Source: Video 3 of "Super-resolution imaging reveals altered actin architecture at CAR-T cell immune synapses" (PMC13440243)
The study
The authors place T cells, with or without chimeric antigen receptors (CARs) against CD19 and CD22, on glass-supported lipid bilayers carrying stimulating ligands, and use high-resolution fluorescence microscopy to examine the actin cytoskeleton at the contact with the bilayer.

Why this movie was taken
It is one of three live-imaging conditions that are compared (untransduced cells stimulated through the TCR, CAR cells stimulated by CAR antigen, CAR cells stimulated through the TCR). Here, CAR-expressing Jurkat T cells settle on a bilayer with anti-CD3, anti-CD28 and ICAM-1, which stimulates their own T cell receptor and not the CAR. Grey signal is SiR-actin, a live dye for F-actin. Single panel, basal plane at the bilayer, spinning disk SoRa microscope, 37°C, deconvolved. The printed clock runs from 00:00 to 09:00 (min:s). The caption says images were taken every 10 s; the 28 frames of this file suggest about 20 s between frames. Scale bar 5 µm.

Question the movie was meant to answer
How do F-actin at the contact plane and the outline of the cell edge change over time when a CAR-expressing cell is stimulated through its TCR?

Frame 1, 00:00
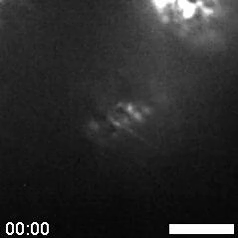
A Jurkat T cell carrying an anti-CD19/CD22 CAR is making its first contact with a bilayer that engages its own receptors: anti-CD3 binds the TCR complex, anti-CD28 supplies costimulation, and ICAM-1 binds the integrin LFA-1, while the CAR has no ligand. In T cells generally, TCR signalling through Lck, ZAP-70 and the LAT/SLP-76 scaffold recruits Vav and WASP- and WAVE-family activators of Arp2/3. Branched actin then pushes the edge outward, and retrograde flow with myosin II arcs carries receptor clusters inward, often leaving a dense peripheral actin ring around an actin-poor centre. The experiment asks whether a CAR-bearing cell still builds and maintains this architecture, and how its edge behaves, when only the TCR is triggered.

At this moment the cell has barely touched down. SiR-actin marks a few separate foci and a faint oblique strand within a patch roughly 5 µm across, with no continuous rim, lamellipodium or cleared centre. The foci are probably the tips of microvilli or ruffles probing the bilayer, though small actin patches nucleated at the first TCR contacts would look similar. A neighbouring cell, only partly in view, already holds far more F-actin, so it may have landed earlier.

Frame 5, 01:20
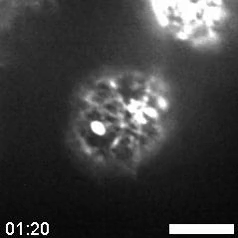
The cell has committed to spreading, and actin polymerization is now probably pushing its edge out over the bilayer on all sides. The contact grows from a narrow patch to a rounded footprint about 8 µm across, mostly after 00:20. TCR and CD28 signalling to Arp2/3, with LFA-1 gripping ICAM-1, would explain this, although the cell body settling into the imaged plane may add to the gain in F-actin signal.

The first foci were not transient probes: the off-centre pair persists, brightens and grows into a dense cluster, which favours sustained actin assembly at early contacts. Another focus appears near the edge by 01:00, and the margin then advances past it while it shifts slightly inward, hinting at retrograde flow. Straight strands reaching outward from the interior at 00:40 give way to a coarse mesh with actin-poor gaps. The margin is still faint and slightly uneven, with no dense peripheral ring or single cleared centre yet.

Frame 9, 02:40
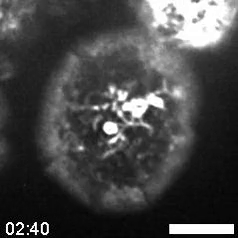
The cell has switched from a patchy contact to full lamellipodial spreading. Its footprint grows from about 8 µm to roughly 12 by 14 µm, fastest between 01:40 and 02:20, and then slows, adding about 11 µm² in the last 20 s against about 30 µm² in the 20 s before. Haze drops across the whole field at 02:20, so a small refocus may exaggerate that last jump. A broad, dim F-actin band now lines most of the edge, consistent with a thin Arp2/3-branched lamellipodium driven by TCR and CD28 signalling. Narrow creases divide this band and notch the outline; one on the flank at 02:20 has largely filled by 02:40, so neighbouring sectors probably protrude semi-independently.

Inside the band, the early mesh has thinned into an actin-poor zone, while the brightest F-actin gathers into a branched set of foci and strands near the centre. The separate round focus moves about 1 µm inward to join them, strengthening the earlier hint of inward transport. Retrograde flow or myosin II contraction could do this, though neither is resolved here. Thus a peripheral band has formed, but the centre is not yet cleared of actin.

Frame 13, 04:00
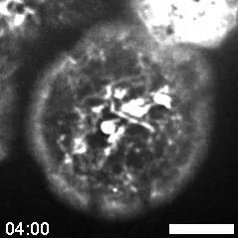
The cell is still spreading, but its expansion is tailing off, and it is reorganising its actin as it does so. The footprint rounds up from about 12 by 14 µm to 14 by 15 µm, advancing steadily until 03:20 and hardly at all after 03:40. On the left flank the broad band narrows and sharpens into a rim about 1.5 µm wide while the edge keeps moving out, as expected if the lamellipodium settles into a steadier balance of Arp2/3 assembly at the edge and disassembly behind it. Two creases at the lower edge persist, so the rim remains segmented.

Behind the rim, the actin-poor zone refills with mesh and foci. One focus grows into a ring about 1 µm across from 03:20, and another condenses where a wedge of the band had been, suggesting that the advancing lamellipodium leaves actin behind.

The bright central actin stays rather than clearing. Its round focus has nearly stopped moving inward and touches the short strand below it from 03:40, while a kinked strand beside it straightens, possibly under myosin II tension.

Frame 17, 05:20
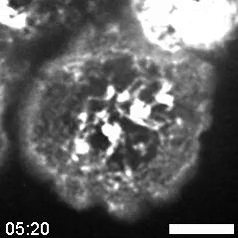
The cell has stopped net spreading, and its edge is changing from a coordinated lamellipodium into sectors that protrude or retract on their own. The contact stays about 15 µm across, near 175 µm²: the left flank creeps out roughly 0.7 µm, while the lower right margin pulls back by up to 1 µm, mostly after 04:40. The lower creases open into notches between lobes and a new notch forms on the right flank, probably where Arp2/3 assembly or LFA-1 adhesion fails locally and contraction wins. The left rim keeps its F-actin signal, but fine mesh fills the zone behind it, so it stands out less.

That mesh now shows slow inward flow: its texture moves toward the centre at about 0.2 µm/min along the lower, right and top sides, though not yet clearly on the left. A thin curved line appears along the top by 05:20, where the outer mesh meets the inner zone.

Inside, actin is condensing. The round focus merges with the strand below it, and the small ring fills in by 05:00, through new assembly or contraction. Beside them, an actin-poor pocket about 3 µm wide becomes sharper, with small foci gathering inside it. This is local clearing, not yet a single cleared centre.

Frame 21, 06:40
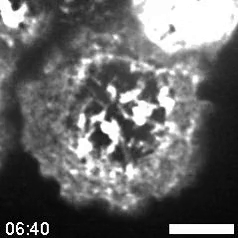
The cell is now losing contact area, about a tenth of it since 05:20, while sorting its actin into two zones: a broad outer mesh and an inner actin-poor region holding dense clusters. The upper right margin withdraws by about 1.3 µm, in steps, with fine spikes along the right flank at 06:00–06:20; the one still projecting at 06:40 is probably a retraction fibre, though a filopodium would look similar. Below it, a faint veil already creeps out again. The lower left margin draws back by about 0.7 µm after 06:00 and the lower notches become shallower, while the upper left still creeps outward, so the sectors continue to act independently.

The left rim has dissolved into a uniform mesh, and the mesh now flows inward on all sides at roughly 0.2–0.4 µm/min. The curved line at the top becomes a continuous thin bundle by 06:20 and moves about 0.6 µm inward with this flow. It resembles the formin-built, myosin II-bearing arcs of other T cells (PMC5560663), but neither protein is labelled. An isolated focus on the right moves about 0.7 µm inward and joins a growing cluster. The oblique central strand shortens after 05:40 as its cluster compacts, through contraction or disassembly. Actin-poor gaps now connect around the clusters, but the centre remains uncleared.

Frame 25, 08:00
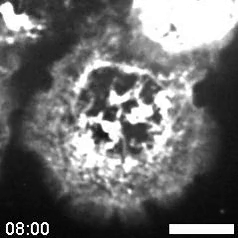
The cell is gathering actin into a contractile-looking inner ring while its outer margin keeps remodelling. The curved bundle at the top thickens, extends down the left flank and moves about 0.6 µm inward, brightening most after 07:20. The outer mesh streams toward it at about 0.4 µm/min on the top, left and lower sides, and at about half that speed on the right. On the opposite sides, separate clusters enlarge and link, so dense F-actin now nearly encloses an inner zone 7–8 µm across. Flowing actin that slows and piles up at this boundary would explain the ring. In Jurkat cells such flow depends mainly on actin polymerization and less on myosin II (PMC6898998), but here the drive is unknown and local assembly could also add actin.

Within the zone, two foci fuse by 07:00, but the clusters stay bridged by strands, so the centre remains uncleared. This is an inner ring, well behind the edge, unlike a classic peripheral one.

Outside, the upper left stops creeping outward and retracts by just over 1 µm, while the right flank's faint veil broadens. The margin there filled in toward the projecting strand by 07:20, weakening my retraction-fibre reading. The lower left withdraws further until 07:20. The lower edge briefly smooths, then becomes diffuse, through thin protrusion or lifting off the bilayer.

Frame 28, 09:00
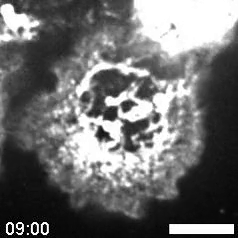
The cell ends the movie by strengthening its inner actin ring while its edge keeps remodelling. The lower and left sides of the ring brighten and broaden outward as foci and mesh pile up there. That mesh still flows inward at about 0.4 µm/min, so delivery from the lamella probably feeds the ring, and the lamella along the lower edge dims by about a fifth. The top of the bundle thickens but nearly stops, moving only about 0.15 µm, so some local assembly or condensation is likely there; its left shoulder still moves in by about 0.35 µm. An actin-poor gap opens just outside it, beside the upper right neighbour.

Within the ring, the largest central cluster briefly merges with the right side, then stands apart by 09:00, joined by strands around small actin-poor pores. These pores have not opened into one cleared centre.

The edge switches direction by sector. The left flank, which had retracted, pushes out a faint veil by up to 1 µm, and by 09:00 a fine strand bridges toward the left neighbour. The right flank's veil withdraws by about 1 µm, mostly after 08:20, and the adjacent notch disappears as the projecting strand retracts. The lower edge sharpens again into angular lobes. Over nine minutes this CAR-bearing cell spreads under TCR stimulation, but keeps neither a stable peripheral ring nor a steady edge; one cell cannot show whether the CAR causes this.

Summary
A Jurkat T cell carrying a CAR lands on a bilayer that engages only its own TCR, CD28 and LFA-1. In T cells generally, these signals drive Arp2/3 assembly at the edge, while retrograde flow and myosin II draw actin inward. At 00:00 the cell touches down through a few F-actin foci. By 02:40 it has spread to about 12 by 14 µm behind a broad, dim lamellipodium, with dense foci and strands already near the centre. Spreading slows and stops near 15 µm (about 175 µm²) by 05:00–05:20, when the margin breaks into lobes and notches that protrude or retract separately, and the contact then loses area. The peripheral band dissolves into mesh by 06:40. That mesh flows inward, slowly from 04:00–05:20 (about 0.2 µm/min) and faster by 06:40–08:00 (about 0.4 µm/min on most sides). A curved bundle, first visible at about 05:20, moves in with it, and by 08:00 bundle and linked clusters nearly enclose an inner zone 7–8 µm across. By 09:00 this ring is stronger, smooth at the top and granular below. The flow is visible, but Arp2/3, myosin and signalling are not.

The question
The movie answers this partly. F-actin at the contact plane passes from scattered foci (00:00), to a peripheral band around central clusters (02:40), to an inward-flowing outer mesh with condensed inner clusters (05:20–06:40), to a thick, incomplete inner ring (09:00). The centre develops actin-poor pores but is never fully cleared. The outline is rounded and only lightly notched at 02:40, then becomes lobed, and stays irregular through 09:00 as sectors advance and withdraw; the left flank retracts after about 06:40 and pushes out again by 09:00. So this cell spreads under TCR stimulation, without a lasting peripheral ring or a stable edge. In the companion movies, the untransduced cell spreads to a similar width with small foci and gains a thin bright rim along much of its edge after about 06:40, whereas the CAR-antigen cell briefly shows a ring around a cleared centre (01:20–02:00), then a dense central mesh with a frayed edge. That is one cell each, so whether the differences are typical or due to the CAR needs many cells.

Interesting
1. The inner ring has two textures: a smooth bundle at the top and coarse, focal mesh below (09:00), although both moved inward at about 0.4 µm/min from 06:40 to 08:00. The top may be a formin-built, myosin-bundled arc, as in other T cells (PMC5560663), and the rest Arp2/3-rich; the neighbour pressing on the top edge could matter instead. The difference is clear; its cause is a guess. Image myosin II light chain, inhibit formins or Arp2/3 separately, and record isolated cells.

2. Early foci grow into central clusters that persist as pores open around them. WASP builds actin foci at TCR microclusters in primary T cells (PMC4355629), but a study of Jurkat cells on anti-CD3 bilayers saw none (PMC6898998), so these clusters may be something else. SiR-actin derives from jasplakinolide, and such probes can alter actin dynamics (PMC12684325); neighbouring cells also brighten throughout, so dye uptake may add to the signal. Persistence is well supported, signalling is not. Image TCR and WASP together, measure turnover by FRAP, and repeat with a genetically encoded actin reporter.

3. The upper right neighbour starts as a dense, finely perforated actin contact and fills in to saturation by about 06:00, without a comparable broad lamella in view. It could differ in contact age, CAR level, viability or dye uptake. The contrast is clear, but the cell is cropped and saturated. Tag the CAR, add a viability dye, and record complete contacts from landing at lower exposure.

